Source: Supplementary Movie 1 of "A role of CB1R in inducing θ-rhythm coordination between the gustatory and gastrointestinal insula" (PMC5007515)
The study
The authors use voltage-sensitive dye imaging in rat brain slices to test whether and how anandamide (AEA), which activates cannabinoid CB1 receptors, affects activity in the gustatory insula (Gu-I) and the neighbouring gastrointestinal autonomic insula (GI-Au-I).

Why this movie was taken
It is the basic recording with 3 µM AEA in the bath, with no baseline correction. A 350 µm tilted-horizontal slice from a young rat (2 to 4 weeks old) is stained with RH414. The opening image is a labelled trans-illuminated view: AI (agranular insula), Gu-I, GI-Au-I and CV-Au-I (cardiovascular autonomic insula), rostral left, caudal right. Thick dashed line: pia mater. MCA: middle cerebral artery. By the labels, the triangle marks the GI-Au-I/CV-Au-I border (the supplement's wording differs). Later frames overlay pseudocolour ΔF/F0 (×10⁻², −0.10 to +0.17): green to red, positive (excitatory) signals; blue, negative. Images were captured every 8 ms; the printed clock ends at 1600 ms. Scale bar 1 mm.

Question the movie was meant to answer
With AEA present, is there activity in these insular areas, and if so, where and when does it occur and how does it change over time?

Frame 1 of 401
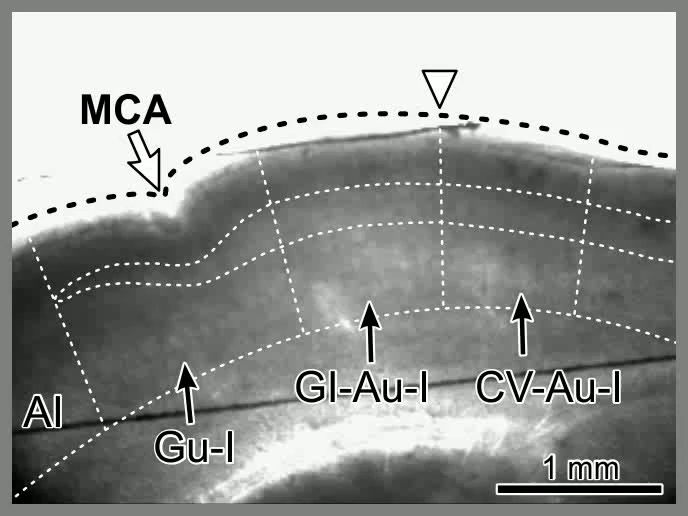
This slice keeps a strip of insular cortex with its local circuit intact: the agranular insula, then the gustatory insula (Gu-I) near the middle cerebral artery, then the gastrointestinal and cardiovascular autonomic areas caudally. The two inner dashed lines probably enclose granular layer IV, since they converge at the agranular border; layers I–III would lie toward the pia and V–VI below, above a deep boundary that likely separates cortex from claustrum and white matter.

In the animal, Gu-I handles taste and GI-Au-I handles visceral signals. In both, recurrent pyramidal excitation is restrained by GABAergic interneurons, and horizontal connections can link the areas. Cut off from their sensory inputs, these neurons must generate any activity largely from within the slice. Elsewhere in cortex, CB1 sits mainly on axon terminals, where anandamide lowers transmitter release. Losing GABA release could free pyramidal cells to fire together, while losing glutamate release would quieten them, and anandamide can also act on TRPV1. RH414 in the membranes reports the summed voltage of many cells, so synchronised depolarisation should be easiest to detect.

Here the tissue appears only as a transmitted-light map, with the layers and areas continuous across the borders. It carries no voltage signal yet, so whether the network is silent or active under anandamide is still unknown.

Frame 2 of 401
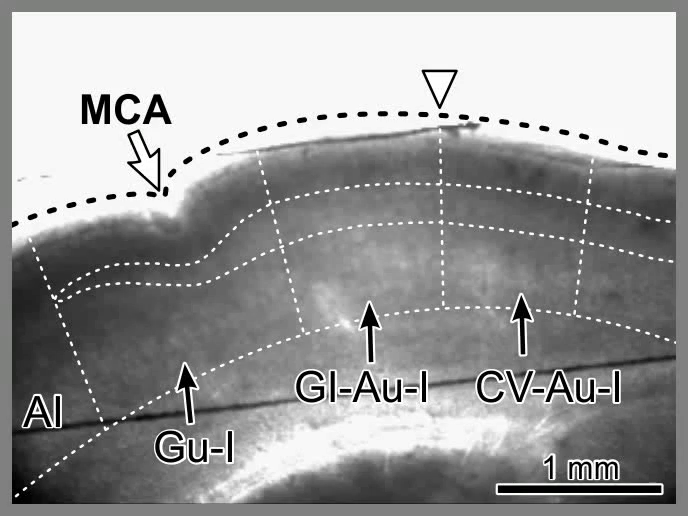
The insular slice shows no change here: the same transmitted-light map of AI, Gu-I and the two autonomic areas is still on view, with the cortical layers and borders where they were. The slight softening of tissue texture around Gu-I is compression, not swelling or a change in the cells.

Because no voltage overlay or clock has appeared, this stillness says nothing about whether the neurons are quiet. Membrane potentials could be swinging in any of these areas without altering this view, since depolarisation shifts RH414 fluorescence by only about a tenth of a percent on the scale used here. Whether anandamide leaves the Gu-I and GI-Au-I networks silent or active remains open until the ΔF/F0 frames begin.

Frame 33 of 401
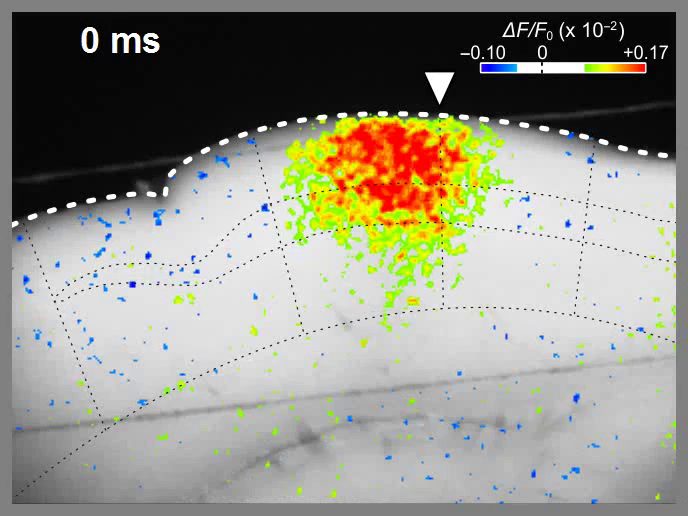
The GI-Au-I network is already strongly depolarised when the recording opens, so the slice is not silent under anandamide. At 0 ms the RH414 signal reaches the top of its scale in superficial GI-Au-I, mainly its caudal half, extends into probable layer IV and thins to a sparse tail in the caudal deep layers. It spills about 0.3–0.4 mm across the border into CV-Au-I and stops. Gu-I shows no excitation. Instead it carries sparse negative signals, concentrated in its superficial layers and nearly absent from its deep layers and the tissue beneath, as would fit recent inhibition or afterhyperpolarisation, although the baseline is uncorrected.

Because the border is anatomical rather than physical, the spill probably follows horizontal pyramidal connections. The superficial peak would fit recurrent excitation of layer II/III cells and depolarised apical dendrites, perhaps released by CB1-reduced GABA output, but the dye cannot separate these. Since activity is present from the first frame, its onset and origin are unseen: this patch may have started here, or be the late part of an event that began elsewhere. Part of it could also be a steady offset.

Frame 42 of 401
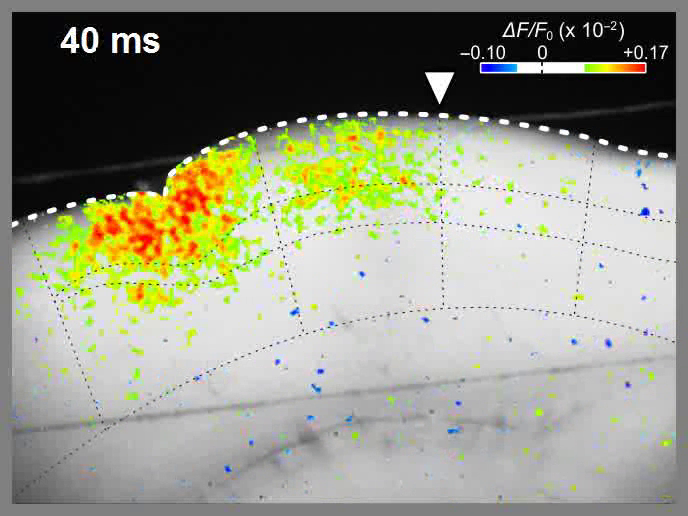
Gu-I ignites while GI-Au-I repolarises. GI-Au-I's deep tail and CV-Au-I spill fade, leaving weaker superficial activity, so a purely steady offset is unlikely to explain the first patch. Gu-I's negative signals vanish by 16 ms as scattered depolarisation appears. It is active across most of its width by 24 ms, and by 40 ms it is strongly depolarised in layers I–III, with a small patch just below probable layer IV.

The burst starts in the middle of superficial Gu-I, around the MCA, at about 21–25 ms. The edge facing GI-Au-I follows a few milliseconds later, the rostral end at about 37 ms, and a strip at the shared border stays weak. Excitation therefore spreads outward from Gu-I's own core, with no front arriving from GI-Au-I. Release from the earlier suppression, followed by local recurrent excitation of layer II/III cells, would fit this order. A weak, distributed input from GI-Au-I or another shared driver could still help trigger it. GI-Au-I's decline could reflect inhibition, potassium currents or synaptic depression. One sequence cannot show causation or a CB1 effect.

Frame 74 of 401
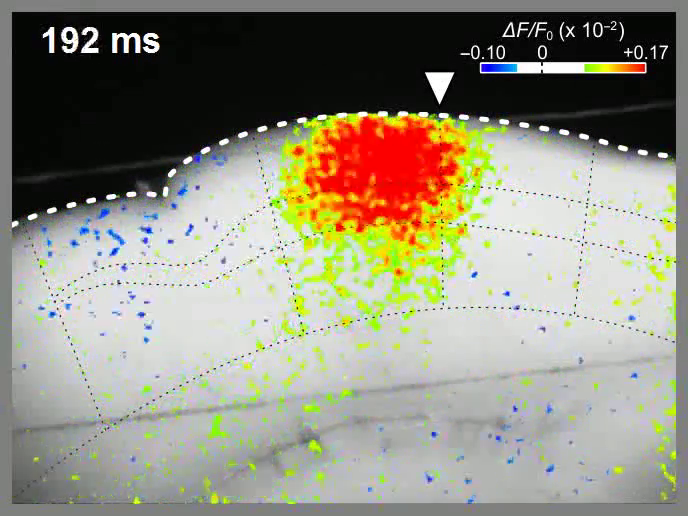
Gu-I's burst now propagates caudally into GI-Au-I, the first crossing of the border as a continuous wave. Gu-I reaches the top of the scale by 64 ms and recruits its deep layers and the agranular insula by 96 ms. Meanwhile the superficial excitation stalls at the caudal border for roughly 80 ms, and GI-Au-I beyond it is nearly quiet, with sparse superficial negative signals at 80–104 ms. From about 112 ms depolarisation enters rostral superficial GI-Au-I and reaches its caudal side by about 135 ms, some 30–40 mm/s. It fills those layers by 160–168 ms and invades the deep layers. Gu-I collapses between 136 and 168 ms, rostral side first. By 192 ms the excitation has spilled about 0.3 mm into CV-Au-I, and the pattern is decaying toward that at 0 ms, suggesting a cycle near 200 ms (about 5 Hz, theta range) if it repeats.

So slow a sweep suggests step-by-step relay through horizontal pyramidal connections. The stall may mean that inhibition in GI-Au-I has to wear off first. Inhibition or potassium currents probably end Gu-I's burst, and its negative signals at 176–208 ms would fit afterhyperpolarisation. A weak column at the caudal CV-Au-I border, active from 64 to 136 ms across quiet tissue, probably reflects a separate pathway. Whether anandamide causes this coupling needs a drug-free comparison.

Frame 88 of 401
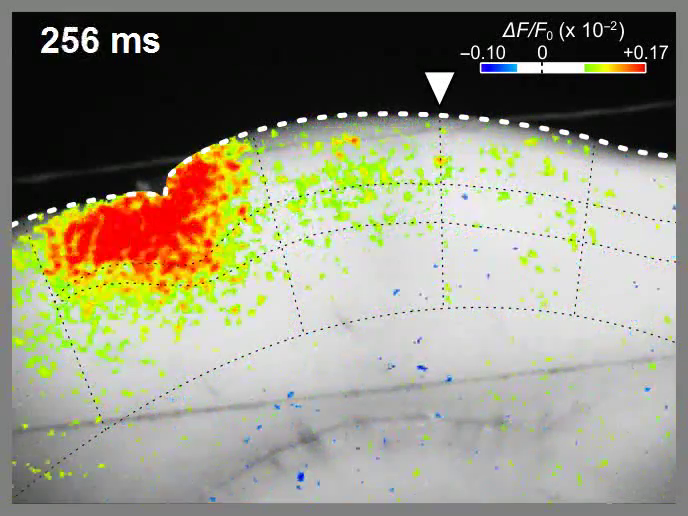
Gu-I starts a second burst of its own, so the roughly 5 Hz cycle is now supported by a second pass. It begins depolarising at about 216 ms, first around its centre near the MCA, then at the edge facing GI-Au-I and last rostrally, and reaches the top of the scale superficially at 248–256 ms. The time from one ignition to the next is about 200 ms. GI-Au-I loses its deep tail and most of its peak by 216 ms, then fades more slowly, leaving weak superficial activity.

Gu-I again lights up across most of its width by 224–232 ms, with a weak strip at the shared border, then recruits layer IV, the upper deep layers and the agranular edge. This order suggests that layer II/III recurrent excitation amplifies the burst before it descends.

Ignition comes just as Gu-I's own negative signals vanish, and it again begins away from the border. That favours intrinsic recovery or rebound in Gu-I, timed by the wearing off of inhibition or potassium currents, over excitation travelling back from GI-Au-I. Diffuse input from GI-Au-I's residual activity could still set the exact moment. Sparse signals near the caudal CV-Au-I border return at a similar phase.

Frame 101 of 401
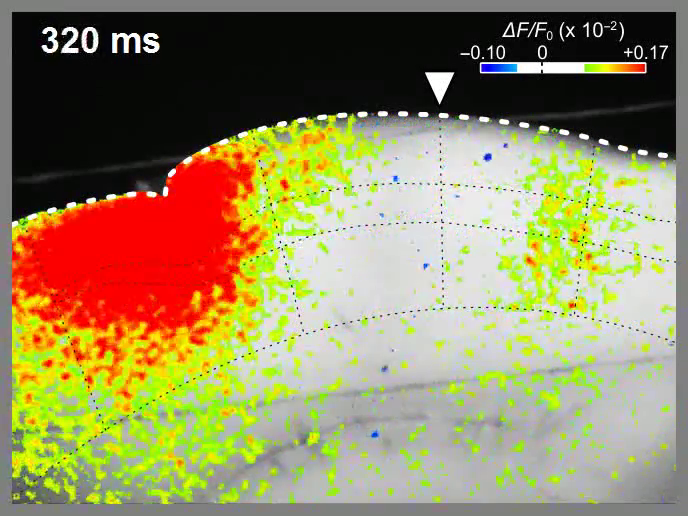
Gu-I excitation peaks and deepens, then begins to cross into GI-Au-I, so the Gu-I-to-GI-Au-I propagation now repeats. Depolarisation becomes strong in layer IV by about 280 ms and in the upper deep layers by 296 ms while extending into AI, supporting superficial-to-deep recruitment, probably through layer II/III projections onto layer V cells. Weaker signal in the tissue below the cortex may be claustral or axonal activity, though scattered light or drift in the uncorrected baseline could contribute.

GI-Au-I falls nearly silent by 280 ms and shows sparse superficial negative signals, most at about 296–304 ms, while Gu-I is at its plateau. Its rostral superficial layers start depolarising at 304–312 ms and are clearly active by 320 ms, some 200 ms after the previous crossing. Gu-I may therefore inhibit GI-Au-I before it excites it. In the baseline-reset companion movie of this slice the same phase carries a strong negative signal, most of which is missing under the GABA-B blocker CGP55845. Slow GABA-B inhibition is a plausible brake, although that baseline was itself set from the blocker-sensitive component.

The caudal CV-Au-I column returns with Gu-I's deep layers, about 40 ms after its superficial ones, spanning all layers while GI-Au-I is quiet. This favours a long-range or deep connection, or common drive, over lateral spread through GI-Au-I.

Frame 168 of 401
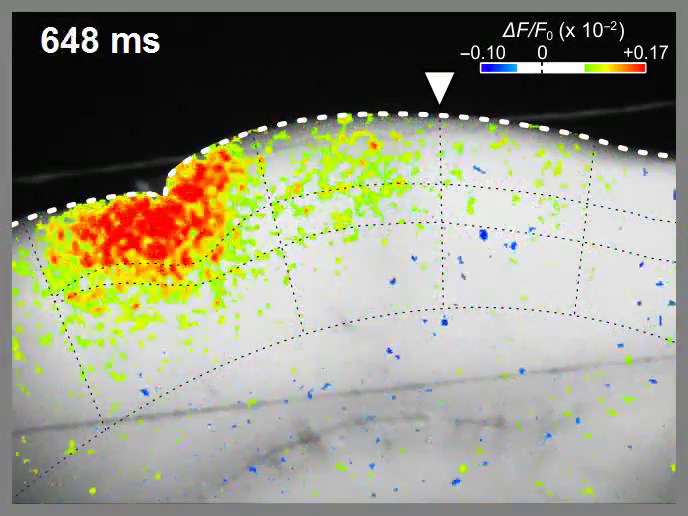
The insular network holds a stable rhythm: Gu-I and GI-Au-I are in nearly the same state at 448 and 648 ms, confirming a cycle near 200 ms (about 5 Hz) with no run-down, though the saturated scale hides changes in peak size.

The two halves of the cycle look mechanistically different. From Gu-I to GI-Au-I, excitation travels as a packet: by 544 ms the rostral side of Gu-I is already repolarising while caudal Gu-I and superficial GI-Au-I stay strongly depolarised, and by 576 ms superficial Gu-I is nearly silent. Inhibition or potassium currents probably close in behind the advancing excitation. Nothing comparable travels back. Gu-I shows negative signals that peak near 592 ms and are clearing by 608 ms, then weak superficial depolarisation across much of its width by 624 ms, while the border strip is still weak and GI-Au-I wanes. Recovery from suppression, then recurrent amplification inside Gu-I, would fit.

The signal below the cortex shifts caudally with the packet and fades by 600 ms, so baseline drift is a poor explanation; claustral or axonal activity, or scattered light, remain possible. The caudal CV-Au-I column again follows Gu-I.

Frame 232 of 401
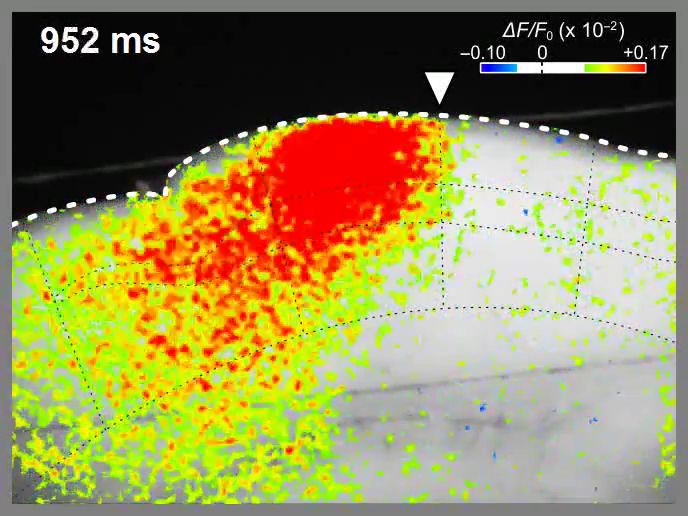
The insular network keeps its roughly 5 Hz cycle without run-down: Gu-I and GI-Au-I have nearly the same layout at 752 and 952 ms. Gu-I is more strongly depolarised at 848 than at 648 ms because this ignition comes about 8 ms early, a small natural variation in the interval.

The packet again passes from Gu-I into GI-Au-I, and Gu-I's burst ends along two gradients. Between 928 and 952 ms its rostral superficial cells lose about half their signal, most completely near the pia, ahead of caudal Gu-I, while the deep layers stay moderately depolarised and fade slightly later. The excitation therefore leans from superficial GI-Au-I into deep caudal Gu-I. Deep cells were recruited later and probably outlast the inhibition or potassium currents silencing layers I–III.

The tissue below the cortex depolarises some 40 ms after deep Gu-I and is still weakly active at 776 ms, when superficial Gu-I is silent. Some deep signal also remains then around the Gu-I/GI-Au-I border, so scattered light is not excluded. The late rise, together with the weak signal directly beneath GI-Au-I at its peak, fits delayed claustral or deep axonal activity driven by layer V–VI output better.

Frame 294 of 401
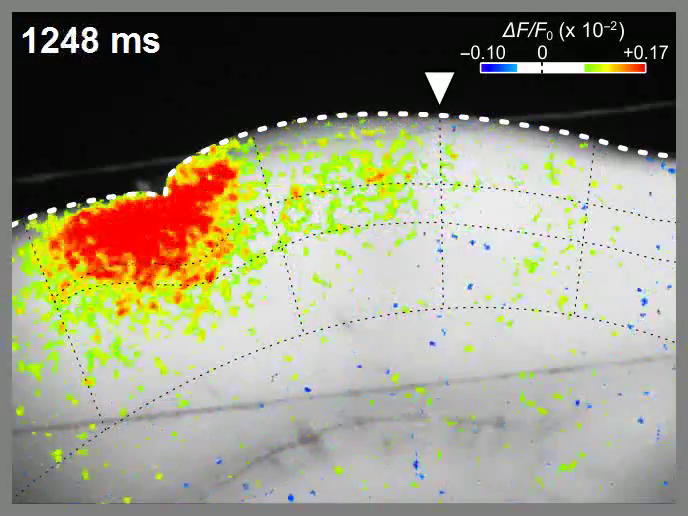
The insular network completes another full cycle without run-down. Gu-I is at closely matching early stages of superficial ignition at 1048 and 1248 ms. At 1224 ms it is about one image further on than at 224 or 624 ms, so a period just under 200 ms has held with little drift.

The two areas differ in how they burst. Superficial Gu-I stays above half-maximal depolarisation for about 130 ms, and its deep layers for about 90 ms, with the tissue below also recruited. GI-Au-I holds about 100 ms superficially but only about 50 ms in its deep layers, saturating by 1144 ms and already weakening by 1200 ms. At that point its fading superficial activity is the only coherent excitation left, yet Gu-I relights across its width by 1224 ms, centre first, with the border strip still weak. Rebound or renewed recurrent excitation within a recovered Gu-I fits this best. Residual GI-Au-I activity might still act as a weak trigger through diffuse connections.

The caudal CV-Au-I column rises with Gu-I's deep layers, peaks around 1096–1120 ms and is gone by 1176 ms, as expected if Gu-I output or a shared driver recruits it.

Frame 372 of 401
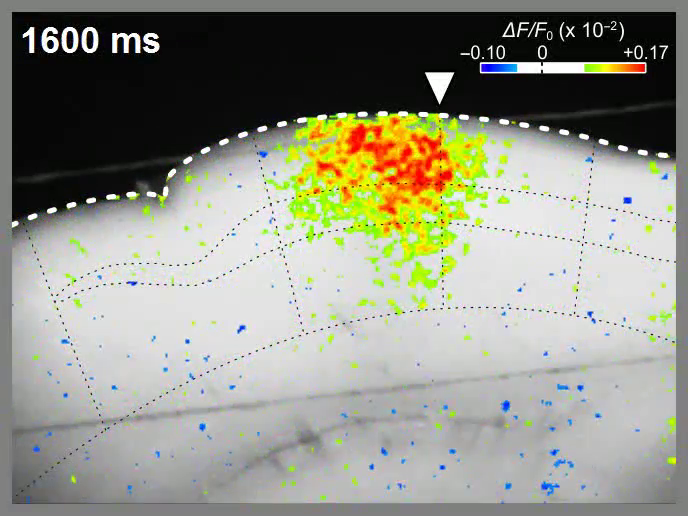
The insular network ends the recording still oscillating: Gu-I matches its 1248 ms ignition stage at 1448 ms, and the final GI-Au-I pattern closely resembles that at 0 ms, about eight cycles earlier. Anandamide-bathed tissue thus sustains a roughly 5 Hz rhythm for 1.6 s without run-down. Deep recruitment is if anything slightly greater than in the first cycles, while the negative signals in Gu-I are sparser; that could be a strengthening response or upward drift of the uncorrected baseline.

GI-Au-I also shows how each packet ends. Excitation enters its rostral superficial layers from Gu-I at about 1504 ms and is strong there by 1520 ms. It saturates much of the superficial width by 1552 ms and persists at 1576 ms after most of Gu-I has repolarised. By 1600 ms the rostral deep signal has gone, and the remaining deep tail lies by the CV-Au-I border, with a spill of only about 0.3 mm across it. Weaker horizontal recruitment or stronger inhibition in CV-Au-I probably stops the packet there, while GI-Au-I's own suppression ends the burst.

The clock holds at 1600 ms, so the later stillness is not network silence. Whether CB1-reduced GABA release, TRPV1 or neither produces this rhythm needs drug-free and antagonist recordings.

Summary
Under anandamide, the insular slice generates a rhythmic wave that starts in Gu-I and propagates caudally into GI-Au-I about every 198 ms (5 Hz, theta range), eight times in 1.6 s. The recording opens late in one such wave, with GI-Au-I already active at 0 ms. As GI-Au-I wanes, Gu-I ignites from the centre of its superficial layers near the MCA (about 21–25 ms), saturates there by 64 ms, then recruits deeper layers and AI by 96 ms. Excitation stalls at the Gu-I/GI-Au-I border for roughly 80 ms, enters rostral GI-Au-I at about 112 ms and sweeps caudally at some 30–40 mm/s, while Gu-I collapses by 168 ms, rostral side first. GI-Au-I spills only about 0.3 mm into CV-Au-I, then fades as Gu-I reignites. Gu-I peaks again after 256 ms, the crossing is strong at 952 ms, and the 1600 ms pattern resembles 0 ms, without run-down.

Recurrent layer II/III excitation probably builds the burst, horizontal pyramidal connections probably carry it, and inhibition or potassium currents probably end it. The dye shows summed voltage, so these mechanisms are inferred.

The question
Yes: the movie clearly shows activity with anandamide present. It arises in Gu-I (frames 42 and 88), strongest in superficial layers, and propagates contiguously into GI-Au-I (frames 74 and 232), where it lingers (frames 33 and 372). GI-Au-I follows Gu-I by about 80–90 ms, and the sequence repeats at about 5 Hz throughout 0–1600 ms. The wave stops near the CV-Au-I border.

The answer is partial on finer points. The start of the rhythm precedes the recording and the saturated scale hides changes in peak size. The uncorrected baseline makes negative signals, lingering GI-Au-I activity and the slight growth of deep signals uncertain. One slice without a drug-free period or CB1/TRPV1 antagonists cannot show that anandamide causes the rhythm, or by which receptor.

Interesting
1. Propagation is one-way. Gu-I ignites from its own core, with no front arriving from GI-Au-I, whereas the crossing into GI-Au-I is contiguous. Confident of the direction, unsure of what restarts Gu-I: rebound, intrinsic pacing or weak diffuse input. Cutting the border, or stimulating each area at different phases, would separate these.

2. The wave waits at the border while GI-Au-I shows sparse negative signals. In the companion movies of this slice, a strong negative signal at this phase after baseline reset is mostly missing with the GABA-B blocker CGP55845, so Gu-I may inhibit GI-Au-I before exciting it. Moderately sure, since that baseline was set from the blocker-sensitive component. Whole-cell recordings in GI-Au-I would test it.

3. Tissue below the cortex depolarises some 40 ms after deep Gu-I, and a weak column at the caudal CV-Au-I border rises with deep Gu-I in every cycle while GI-Au-I is quiet. Gu-I output may recruit claustrum, deep axons or a long-range pathway. Fairly sure of the column's timing, unsure of the cause; scattered light may add to the signal below. Tracing from Gu-I, a cut below layer VI and local silencing of Gu-I would test this.

